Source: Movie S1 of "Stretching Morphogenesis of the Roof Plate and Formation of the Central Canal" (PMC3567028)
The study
The authors use transgenic zebrafish with cytosolic GFP in roof plate cells, which lie at the dorsal midline of the neural tube, to follow these cells in living embryos during the period when the primitive lumen of the neural tube becomes the central canal.

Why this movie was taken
It is the low-resolution overview of the spinal cord in the SqET33 enhancer-trap line, with no mutation or drug treatment mentioned. GFP (shown in grey) marks roof plate cells; the line also labels some lateral dorsal interneurons. Embryos were removed from the chorion, anaesthetised with Tricaine and mounted in low-melting agarose for confocal time-lapse. There is one panel, in the upper part of the frame; the lower part is empty. It appears to be a side view with dorsal up, but the caption does not state this. The printed clock runs from 36:00 to 73:15 (hours post fertilisation; caption: 36–72 hpf), about 15 min per frame over 150 frames. No scale bar is seen.

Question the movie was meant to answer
What, if anything, happens to the shape and arrangement of the GFP-positive roof plate cells over this period, and how does it compare along the length of the cord?

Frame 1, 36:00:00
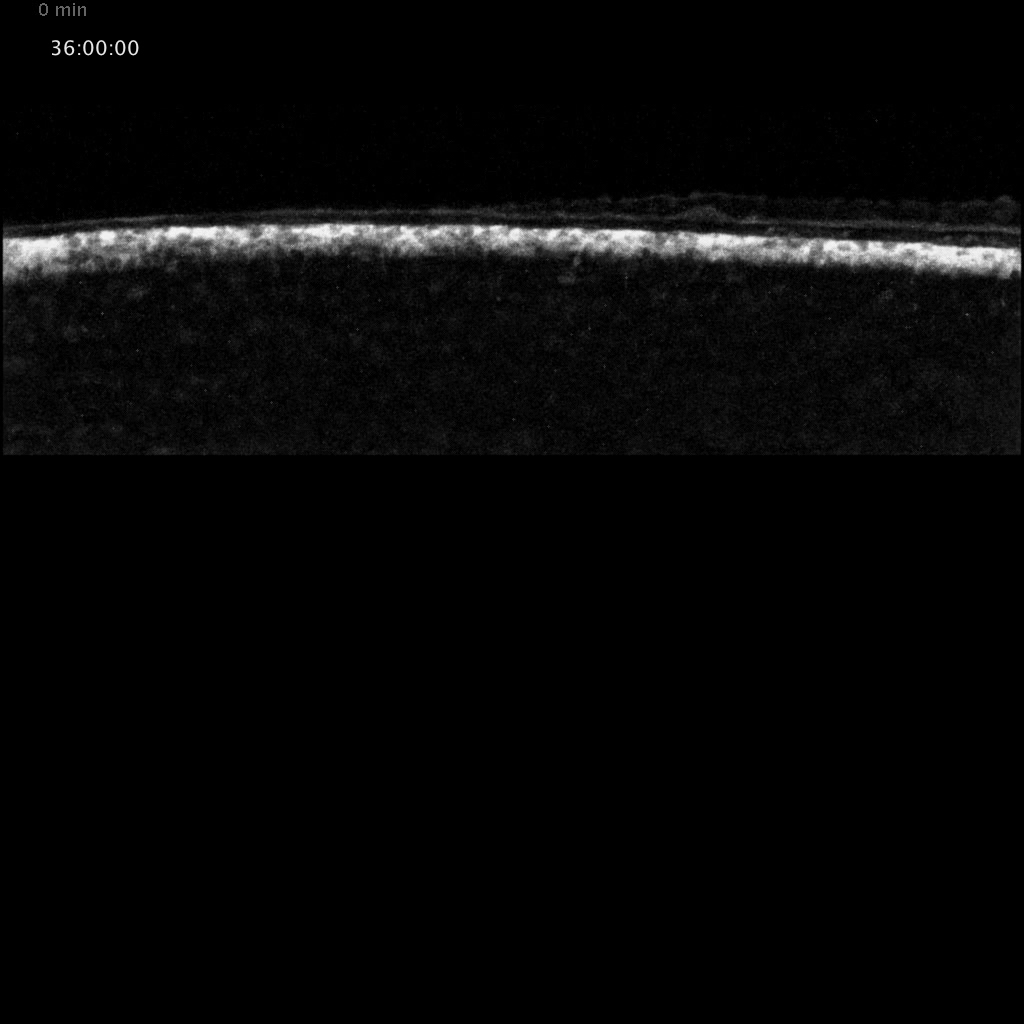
The roof plate is still a compact strip of cells capping the dorsal spinal cord at 36 hpf, with no long extensions into the tissue below. These glia-like cells close the neural tube at its dorsal midline, and in vertebrate embryos generally they also secrete BMP and Wnt signals that pattern dorsal neurons. They are neuroepithelial, so their apical ends should face the primitive lumen, a tall midline slit that is later reduced to a small, ventrally placed central canal. The movie asks what the roof plate does meanwhile: stay as a cap, lose its contact with the lumen, or change shape to keep it.

Cytosolic GFP fills the cell bodies, which form an unbroken band a few rounded profiles deep along the whole length in view. The mottling within it probably reflects tightly packed cells with unequal expression. The ventral border is uneven, with only short, faint projections, and one weak spot just beneath could be a labelled interneuron or a process. The cord below is almost unlabelled, so the lumen itself cannot be seen and its position must be inferred. Thin, dim layers dorsal to the band are probably skin and fin fold. No clear difference along the axis is visible yet.

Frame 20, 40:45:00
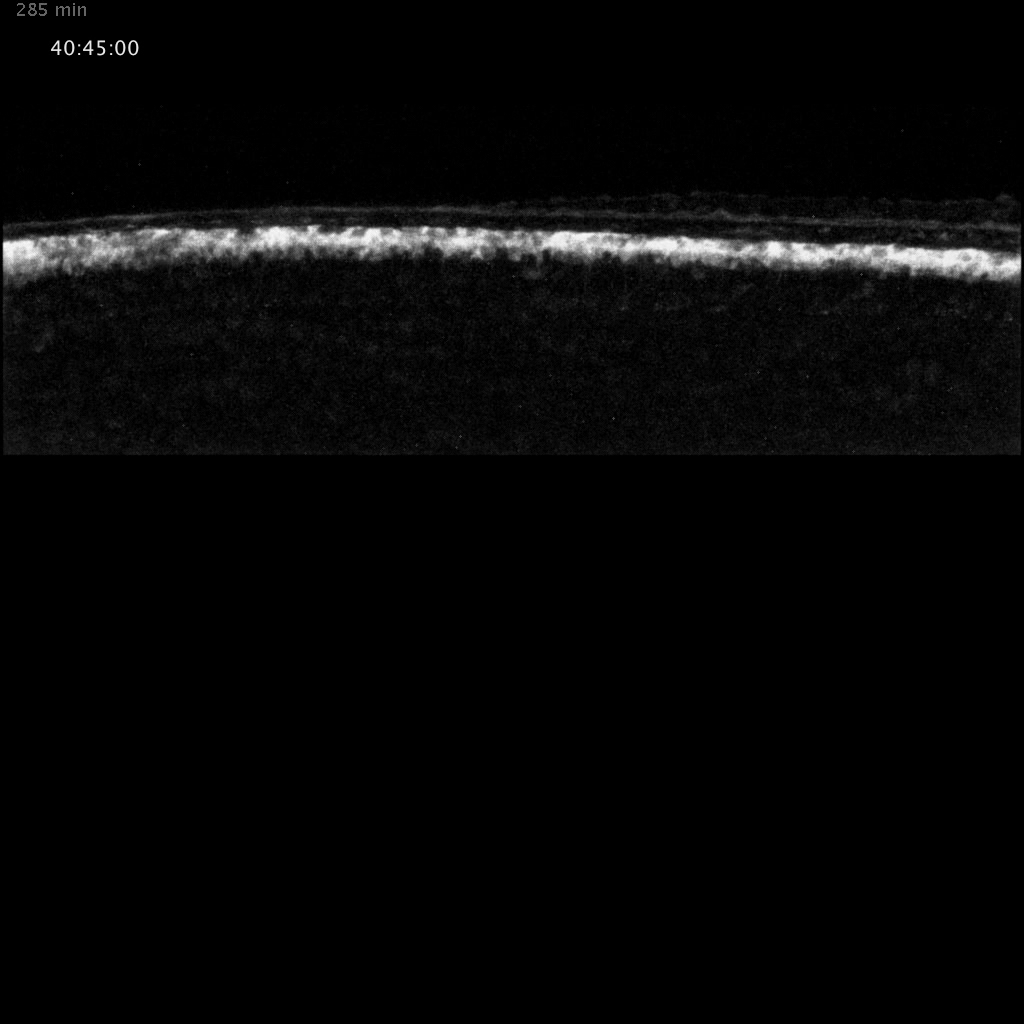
The roof plate remains a compact cap through 40:45 hpf: its height is essentially unchanged in mid-cord and posteriorly, so its cells are not yet stretching toward the lumen. The ventral margin, diffuse at 36 hpf, becomes scalloped, with short GFP-filled stubs separated by dark, rounded gaps, most clearly in the middle of the cord. This may be the ventral ends of roof plate cells narrowing while unlabelled neighbours, perhaps dorsal progenitors or neurons, fit between them. Rearrangement within the band, or a slight change in the depth imaged, could give the same look.

The larger movement is shared. The cap and the weak spot beneath it slide together toward the end with the lower fin fold by about one cap thickness, while the skin over the other half of the field stays put, so this is not embryo drift. The neural tube is probably shifting lengthwise under the skin, and the cap also begins to sink away from it. Faint hooked or oblique profiles deeper in the cord, with a few dots, could be labelled interneurons and their processes.

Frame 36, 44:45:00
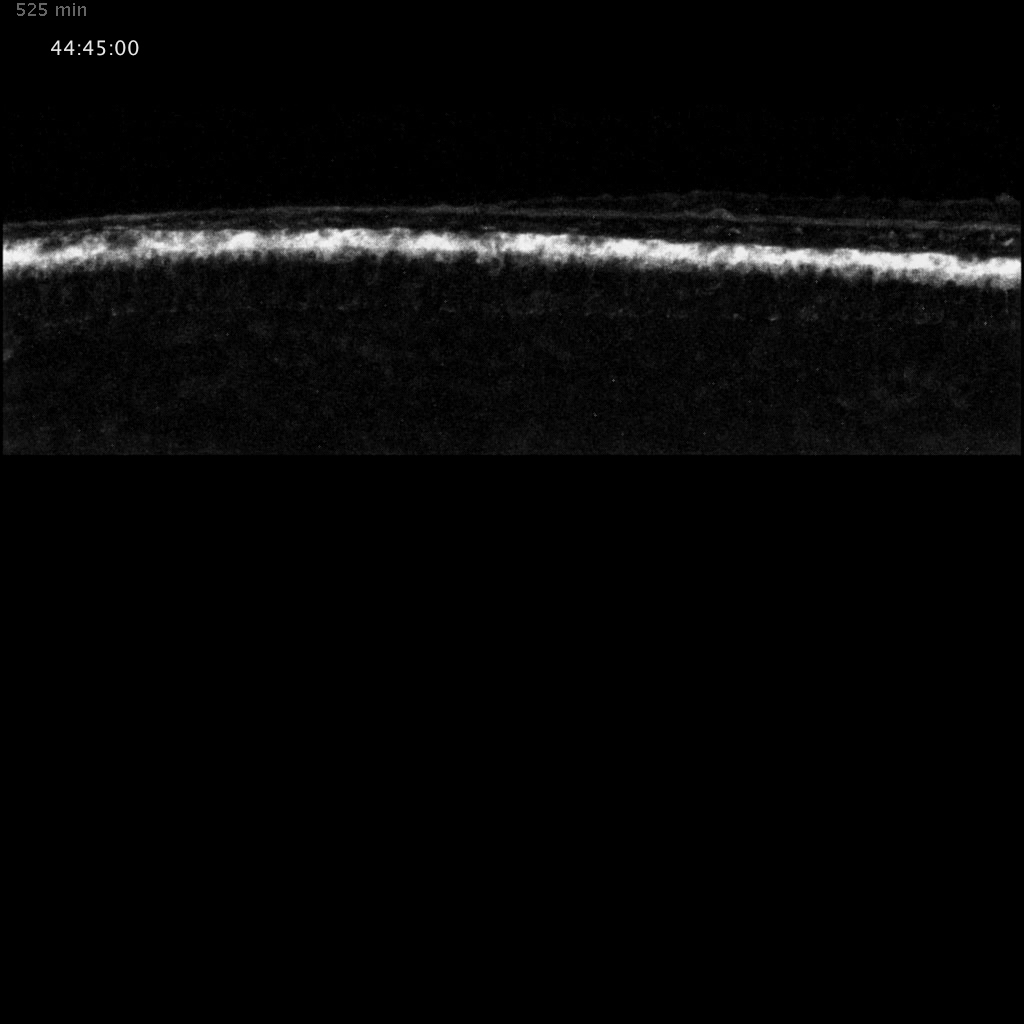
The roof plate still caps the cord without stretching at 44:45. Its height is unchanged in mid-cord and posteriorly and falls slightly toward the lower-fin-fold end, so nothing shows its cells gaining length yet. What changes is its place: the whole cap keeps sliding toward the lower-fin-fold end, again by about one cap thickness, and sinks further from a skin that hardly moves. Growth of the cord, or of tissue above it, could cause this.

Beneath the cap, very faint vertical streaks become more apparent, and a dotted line of weak GFP sharpens at roughly twice the cap's own height below the dorsal edge. The line sinks with the cap instead of moving away from it, so it does not report lengthening. Processes or axons of labelled lateral interneurons, overlapping the midline in this view, are one explanation; thin processes of roof plate cells already attached to the lumen roof are another. The dots are clearer first toward the end with the taller fin fold and later appear along most of the cord.

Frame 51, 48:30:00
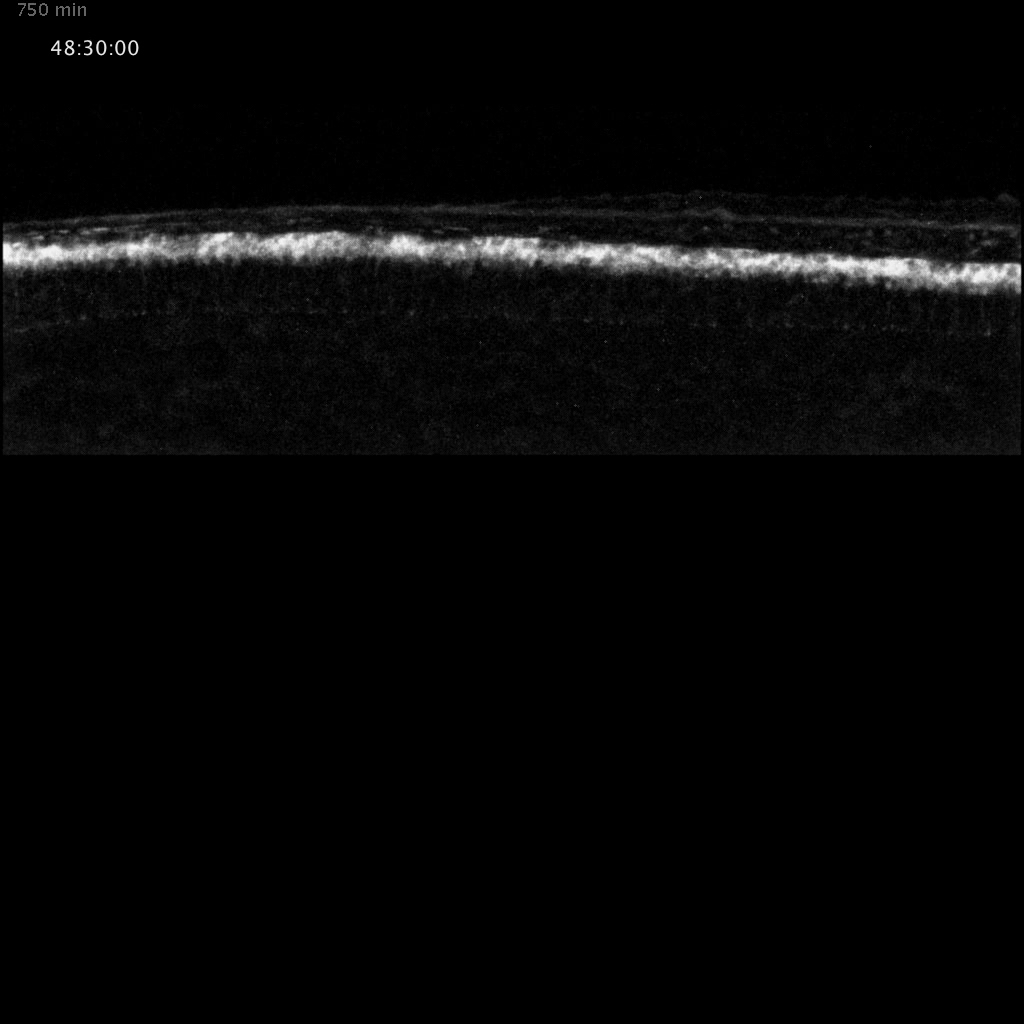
The roof plate has still not lengthened by 48:30. Its cap keeps the same height over most of the cord and is thinner toward the lower-fin-fold end, and it continues to slide that way and to sink from the skin, fastest toward the taller-fin-fold end. The sinking carries everything below with it, which suggests the dorsal cord is moving as one piece.

The dotted row sharpens into a nearly continuous series along most of the cord, and faint parallel streaks run down toward it. Followed with the drifting cap, some streaks lead to individual dots, though toward the taller-fin-fold end that match is no better than chance. The row lies deeper than at 44:45 only by about as much as the cap has sunk, so the distance between them is fixed. These look like real radial structures with swollen ends, but their length is not changing, and the movie does not show that they belong to roof plate cells. Processes of labelled interneurons lying beside the midline remain possible. The row spans both ends, so it gives no clear axial sequence.

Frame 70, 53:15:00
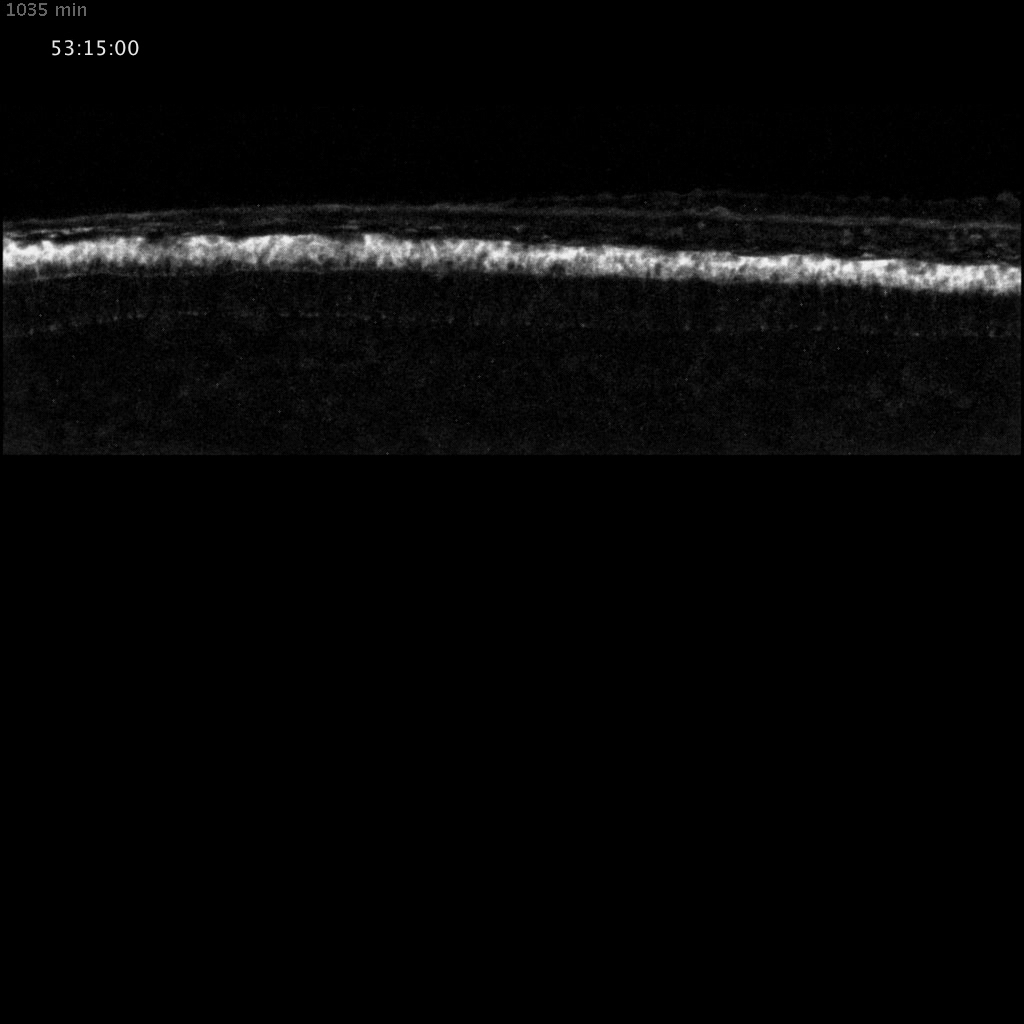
Roof plate cells begin to stretch, first toward the end with the lower fin fold. From about 51:45 a thin, smooth line separates from the underside of the cap there, and short GFP-filled strands bridge the narrow gap between them. By 53:15 the layer from dorsal edge to line is about 15-25% taller than at 48:30 at that end, has barely grown in mid-cord and has not grown at the other end. Because the line starts at the cap's own ventral margin and strands end on it, it is probably the roof plate's joined ventral (apical) ends. A labelled axon running just under the cap is the alternative.

The cap's mottling resolves into upright strands around dark, rounded spaces, as if the cells are becoming more columnar around unlabelled cells or GFP-poor compartments.

The deeper dotted row is separate: it lies well below the line, sinks little more than the cap and keeps its distance from it. Its dots drift along the axis with the cap, whereas the skin barely moves, so they lie within the moving cord.

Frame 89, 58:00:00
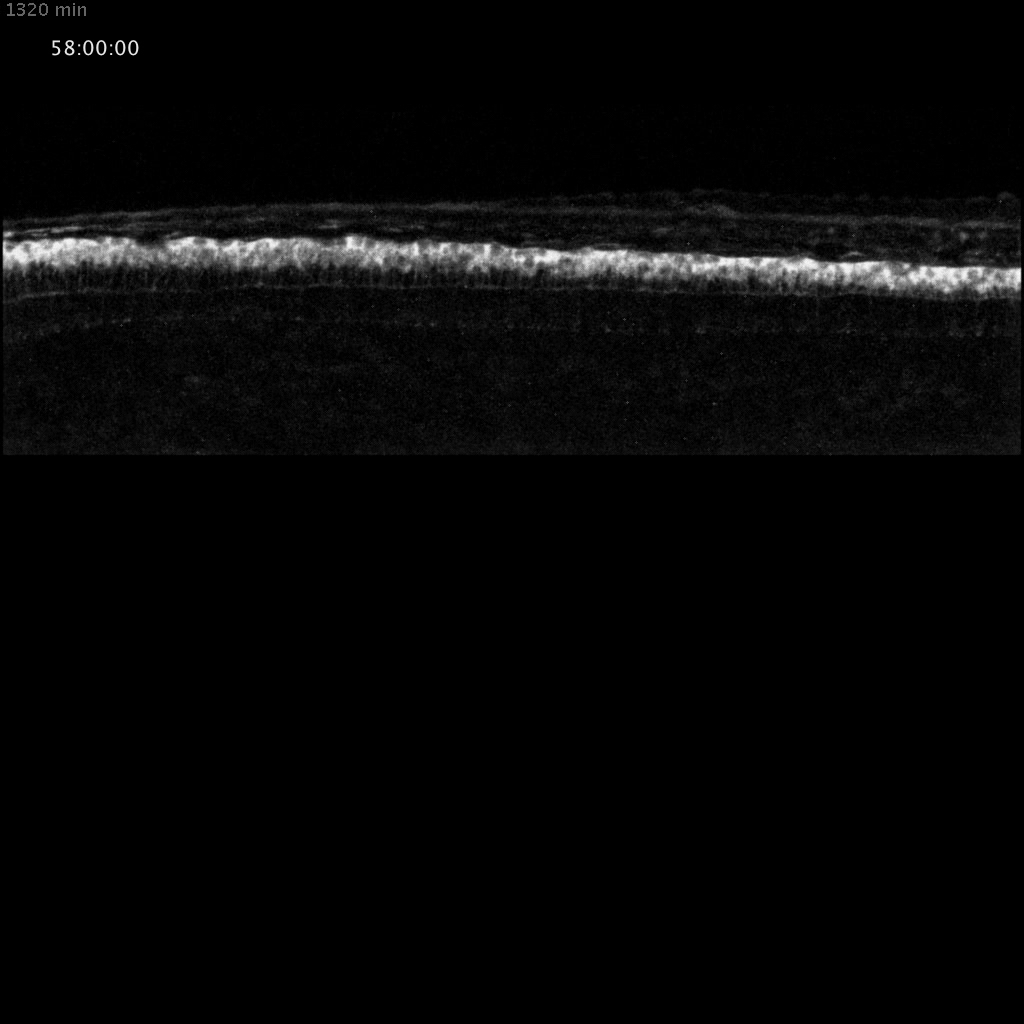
Roof plate cells are now visibly stretching ventrally while their bodies stay at the dorsal midline. Beneath the cap, cytoplasm draws out into a palisade of fine parallel processes separated by dark gaps. The processes all end on the thin line, which descends steadily as they lengthen, while the dorsal edge of the cap sinks only about a quarter as far in mid-cord. The line marks the processes' shared ventral limit, which supports joined apical end-feet, probably on the roof of the receding lumen. In other zebrafish, the roof plate begins to extend at about 52 hpf as the lumen contracts (PMC5717339). Whether the cells push or are pulled cannot be told here.

The deeper dotted row keeps its depth and most of its brightness, and faint streaks still reach it from below the line, so it belongs to something other than these end-feet.

Stretching is graded along the axis. Since 53:15 the layer has gained about 40% in height toward the lower-fin-fold end, probably anterior, and about 20% in mid-cord, where it started at about 55:00; at the opposite end it is only beginning by 58:00. The forward slide of the cord continues, at a slower pace.

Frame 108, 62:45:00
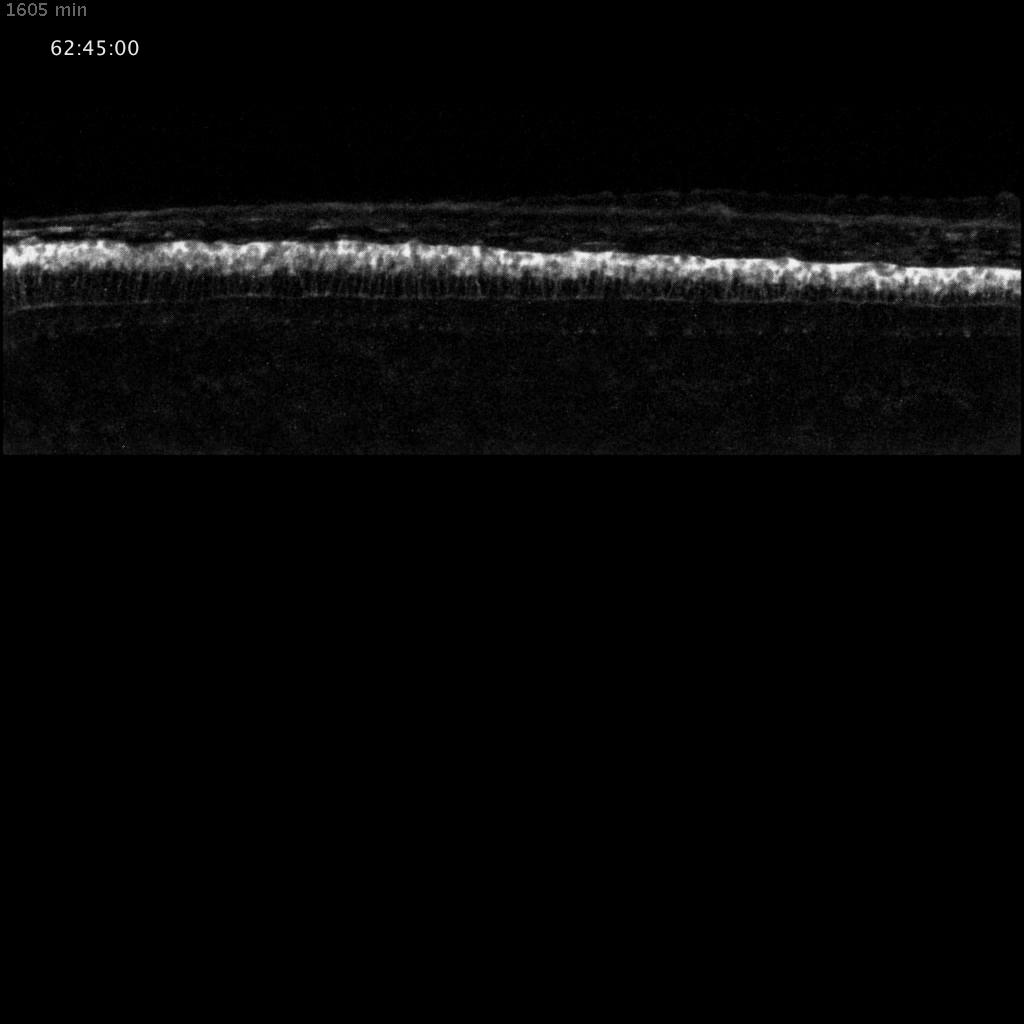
Roof plate cells keep stretching ventrally as a coordinated sheet, with their bodies still at the dorsal midline. The line of presumed end-feet sinks steadily and stays nearly unbroken, while the dorsal edge of the cap sinks less than half as far in mid-cord and hardly at all posteriorly, so most of the descent is real lengthening: the layer gains about 15% in height along the whole field. A continuous line suggests the apical ends are joined, probably by junctions, and move together with the lumen roof instead of each process growing out alone like an axon.

The palisade becomes sparser and sharper. Individual processes are now thin threads running from cap to line, some slightly tilted near the probable anterior end. The cap of cell bodies keeps nearly its full thickness over most of the cord, so the added height lies almost entirely in the processes.

The posterior end now has short processes along its length. They grow at a similar relative rate but remain shorter than those anteriorly, so the graded pattern persists. The deeper dots barely move as the line nears them, which further separates them from these cells' end-feet; labelled interneuron axons are one possibility.

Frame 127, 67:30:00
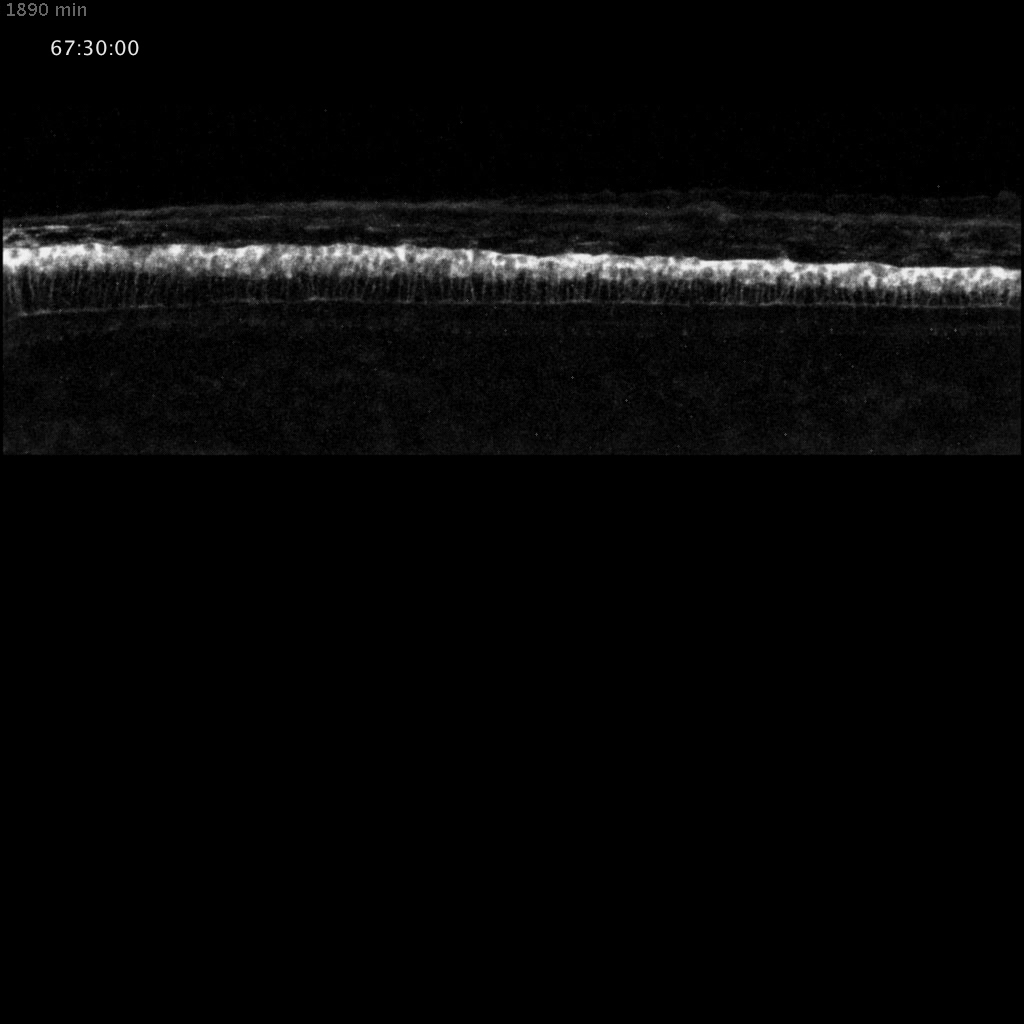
Roof plate stretching has slowed sharply in this field, and the cells seem to be refining their shape more than gaining height. In mid-cord the line of presumed end-feet sinks only slightly, mostly early in the interval, and the cap's dorsal edge sinks about half as far, so the layer gains only 2-3% in height. The probable anterior end still gains about 8%, and the posterior end a few per cent. The threads expose more of their length, partly because the cap's ventral edge thins slightly, perhaps as cytoplasm and cell bodies draw dorsally or the processes narrow.

Individual threads persist between cap and line, and the line stays nearly unbroken, which fits end-feet still joined as a sheet. A pause in lumen closure could explain the slowing, but the lumen is unlabelled. The lengthwise slide of the cord has also almost stopped.

Posterior processes become more distinct and regular, though they remain shorter than the anterior ones, so the axial gradient persists. The deeper dots fade nearly in place posteriorly but persist faintly in mid-cord and anteriorly, without joining the line; their identity is still open.

